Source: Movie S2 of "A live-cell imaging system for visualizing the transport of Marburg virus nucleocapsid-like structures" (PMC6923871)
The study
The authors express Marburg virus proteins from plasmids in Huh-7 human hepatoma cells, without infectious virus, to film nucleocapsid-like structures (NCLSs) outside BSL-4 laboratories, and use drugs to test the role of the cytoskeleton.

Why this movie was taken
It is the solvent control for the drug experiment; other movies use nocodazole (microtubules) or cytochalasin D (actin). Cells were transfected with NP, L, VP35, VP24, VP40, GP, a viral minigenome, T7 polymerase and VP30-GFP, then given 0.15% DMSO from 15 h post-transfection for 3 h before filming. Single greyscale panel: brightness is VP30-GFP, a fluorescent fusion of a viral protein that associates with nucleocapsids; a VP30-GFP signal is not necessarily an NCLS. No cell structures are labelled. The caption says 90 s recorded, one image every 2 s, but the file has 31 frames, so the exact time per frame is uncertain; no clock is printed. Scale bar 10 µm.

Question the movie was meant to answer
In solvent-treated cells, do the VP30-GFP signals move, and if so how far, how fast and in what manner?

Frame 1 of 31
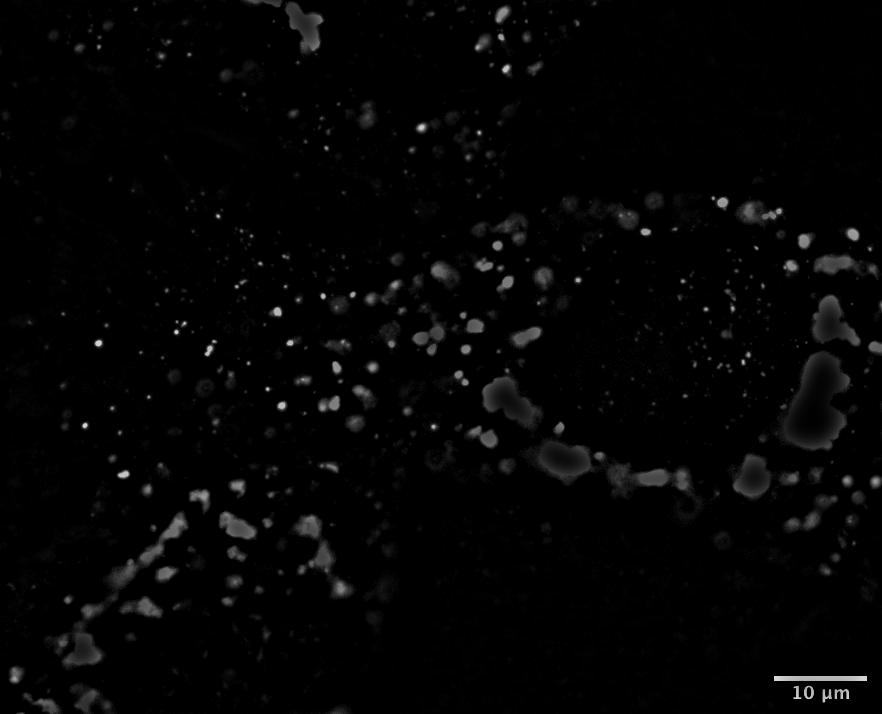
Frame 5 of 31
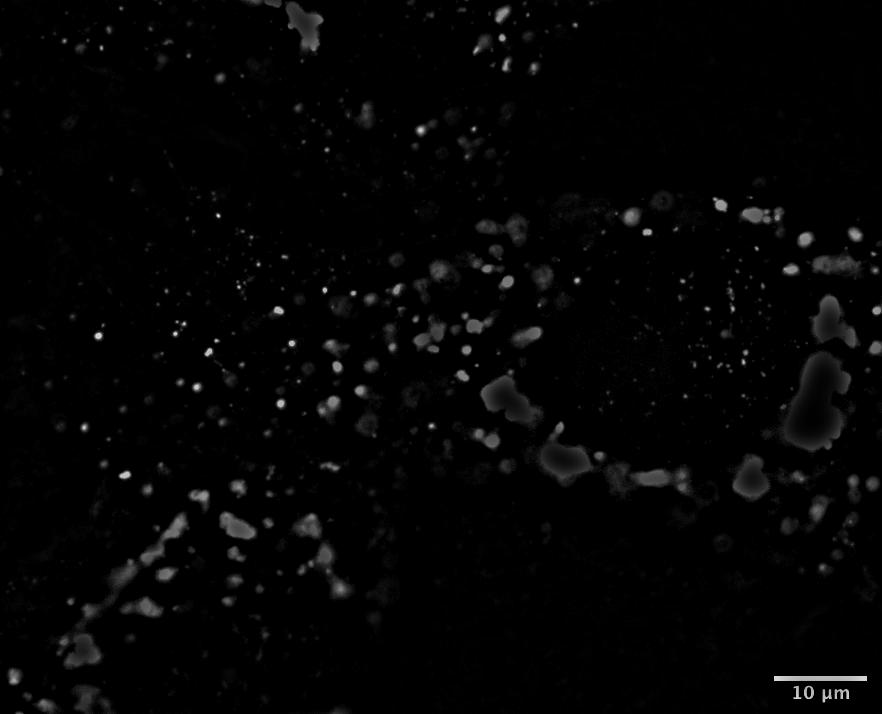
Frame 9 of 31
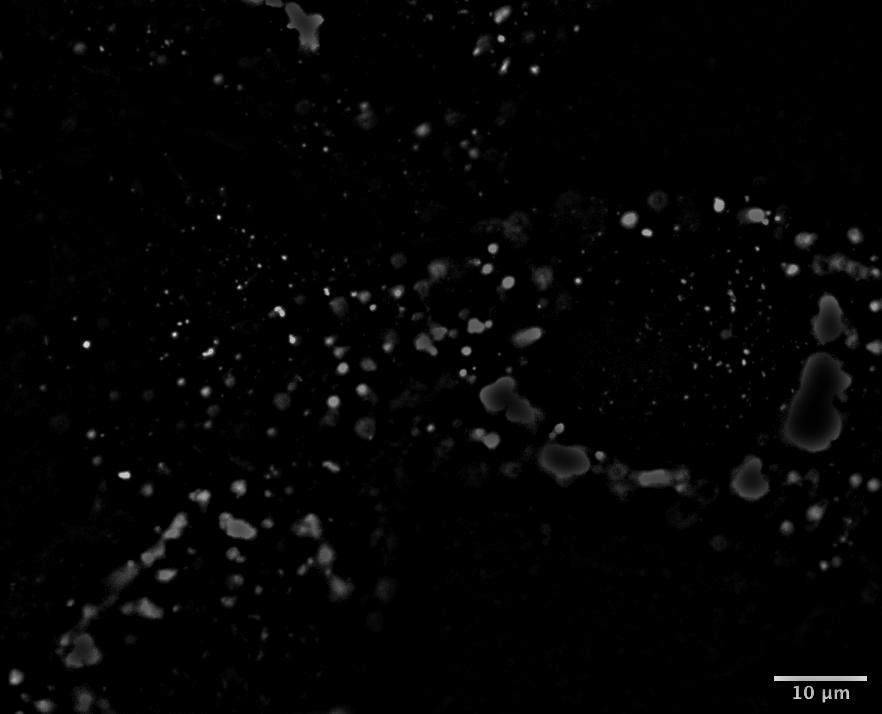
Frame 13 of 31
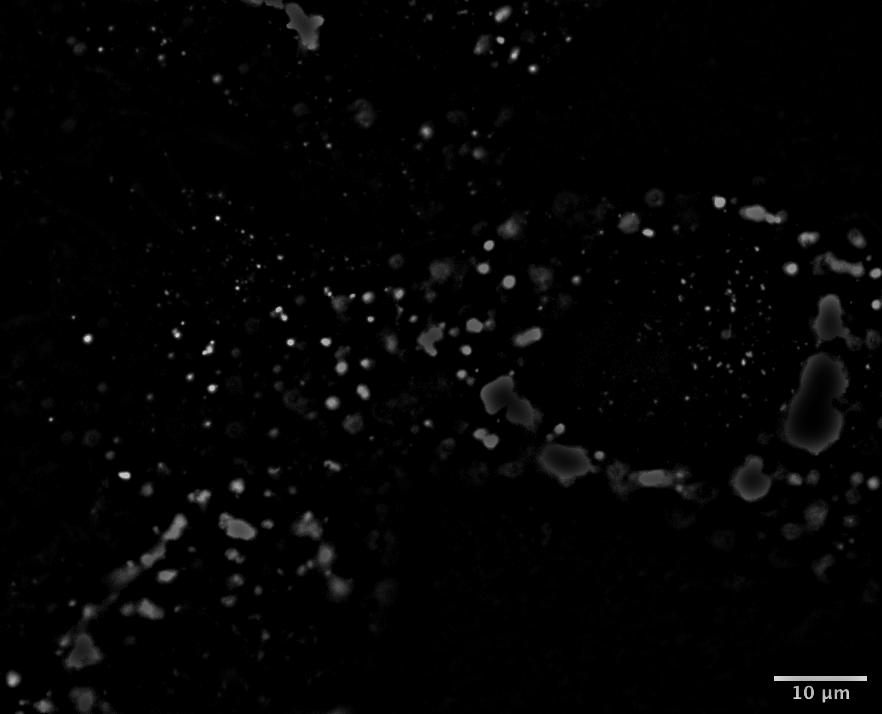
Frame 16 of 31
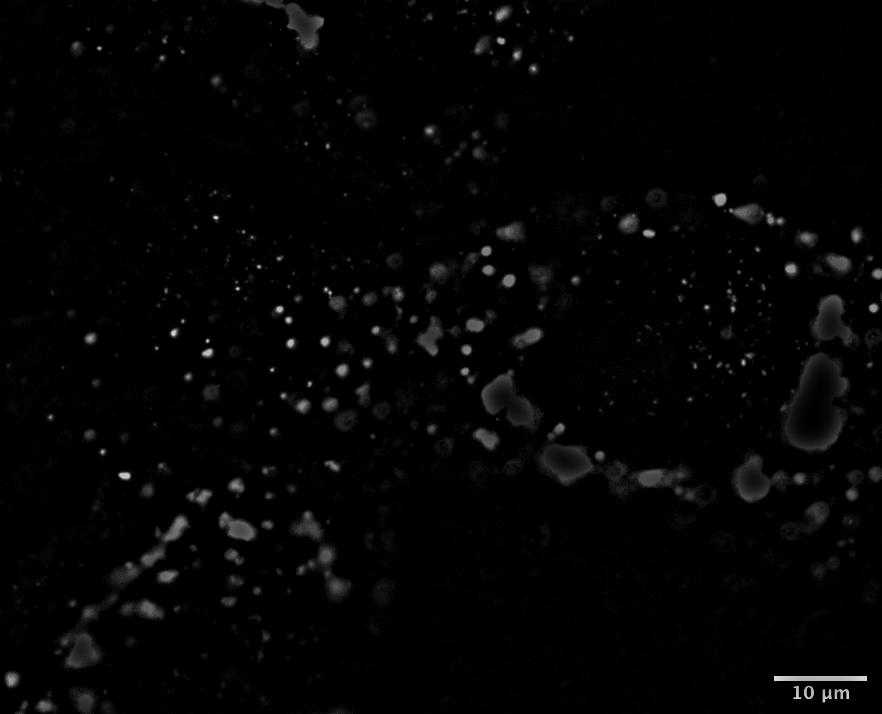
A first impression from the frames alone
One punctum crosses a field of nearly immobile puncta and passes a stationary one without stopping. Seen: most fine puncta here keep their pattern, while one faint, slightly elongated punctum glides almost straight for about 6 µm (frames 1-20) at roughly 0.11-0.16 µm/s. It meets a stationary punctum around frames 20-24, and an elongated signal emerges beyond it with its long axis along the path, about 8.5 µm from the start by frame 28 if it is the same particle. Inference: similar-looking particles in one compartment are in two transport states, tethered or driven, rather than spread over a range of diffusivities. The encounter neither captures the runner nor moves the stationary particle, so they may lie at different depths or the runner's machinery may tolerate obstacles. If the darker area is a nucleus, the runner is probably above or below it.

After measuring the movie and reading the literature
Rod-shaped viral particle glides past a parked one
In one patch of one cell, where most fluorescent Marburg viral-protein spots barely move, about 4 of 79 tracked spots run, and one elongated runner overlaps a parked spot and continues beyond it; that moving and parked particles coexist has been described before.

Marburg nucleocapsids are rods moved by actin. In this solvent-control cell the first reader saw one faint spot glide through a dark area of nearly still spots and pass one of them.

Against the reading first. It is not the only runner: 4 of 79 tracks in the area run. Only one complete overlap exists; a second, at frames 30-31, is cut off by the movie's end. The split into runners and parked spots is fragile. Two groups fit better than one in all six tracking settings, but the empty gap partly fills with permissive linking, net displacement does not prefer two groups, and none of the three other movies shows the split. Tethering, depth and actin drive of this particle cannot be tested: one label, one plane.

The run itself is real. After drift correction it covers 6.2 µm in frames 1-20 and 9.0 µm by frame 29, at 0.35 µm per frame, 0.17 µm/s at 2 s per frame or 0.12 at 3 s. It merges with a stationary spot in frames 21-23 and is resolved beyond it in frame 24. It is probably the same particle: the traveller is elongated before and after (axis ratio 1.87 and 1.90), while the resident stays near-round. No special pause is seen. Whether the resident was nudged is unresolved: it ended 0.38 µm away, but other dim parked spots wander as much.

'Similar-looking particles' is doubtful. The target is a rod lying within about 6.5° of its path and more elongated than 90% of 33 isolated dim parked spots, though two other runners overlap the parked range (p=0.07). Some parked spots may be VP30 foci or small inclusions rather than held nucleocapsids. Yet one runner comes to rest for about eight frames, so at least one particle changes state; no restart could be confirmed.

Runs also occur in the encircled areas of the untreated and nocodazole movies, and in none of 254 tracks under cytochalasin D, as expected for actin-driven transport.

The source paper reports directional runs of this speed, says most signals move little and randomly, and excludes them; its three figures do not show the encounter. For Ebola, 6.9% of such structures run while many do not move, and immobile Marburg nucleocapsids are described. So coexistence is known. What remains is one overlap event, a projection crossing of little consequence. The 2013 Marburg paper could not be opened.

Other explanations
1. Mobile and parked puncta are different objects (NCLS rods against VP30-only foci or small inclusions) rather than one kind in two states: about 50%, compatible with the best explanation. For: the target's axis ratio 1.98 exceeds the 90th percentile (1.71) of 33 isolated dim parked puncta; the paper assigns most signals to VP30 without NCLS. Against: the other 2 runners measured (1.52 and 1.34) overlap the parked range, and the 3 runners together do not differ significantly (p=0.07); one of the two (1.34) was not aligned with its path (median 42°); one runner comes to rest.
2. Continuous spread of mobilities: about 25% for this area. Against: 2 components preferred in 6 of 6 settings. For: intermediates appear with permissive settings, net displacement prefers 1 component, and all 3 other movies look continuous.
3. Identity swap at the meeting (runner stops, resident leaves): about 7%. Against: the elongated signal emerges and the round one stays.
4. Physical contact that displaces the resident: about 10%. The 0.38 µm shift lies within the spread of dim parked spots and started earlier.
5. Drift, focus or tracking artefact for the run itself: under 2%; it is visible frame by frame.

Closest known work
Nearest: PMC7407605 (opened). Ebola NCLSs in Huh7 with VP30-GFP: 6.9±2.7% travel long distances directionally while many 'do not move, or travel only short distances', attributed to defective assembly or saturated transport machinery; actin tails pulse. Same: coexistence, and a similar share (4 of 79 here, with a different cut-off). Differs: Ebola, three proteins plus VP30-GFP, runs over 10 µm. Left as new: only the single overlap-and-continue event, which I did not find in the passages read.
PMC4199773 (passages opened): Marburg-infected cells with VP30-GFP; moving nucleocapsids, and many immobile ones for an NP PSAP mutant beneath the plasma membrane.
PMC9333320 (passages opened): review; actin-tail propulsion, 100-400 nm/s.
PMC12607913 (passage opened): separates inclusion bodies from NCLSs by size and by random against directional movement.
PMC12428937 (passage opened): nucleocapsids move in both directions between connected cells; no parked/running analysis in the passage.
PMC6923871 (opened): the source.
PMC3761630 (Schudt 2013, the original Marburg live imaging): not in the open collection, not checked.

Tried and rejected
Displacement and dimming of the stationary punctum as an effect of the encounter: within what other dim stationary tracks show. Slowing at the encounter: within the runner's own variation. A clean empty gap between runners and parked spots: seen at the first setting but not robust. A parked punctum starting to run at (691,275), suggested by the tracker: frame view shows the parked spot remains and a separate signal emerges. The tracker made the same identity swap on the target after frame 20, so frame-by-frame positions were used. The first pass in S1 with a 5 px link limit missed the runs; 7 px recovered 13. S4 was tracked only with the 5 px limit; its projection also shows no trails. A simulated round-spot control gave a median axis ratio of 1.04, so the fit does not create elongation.

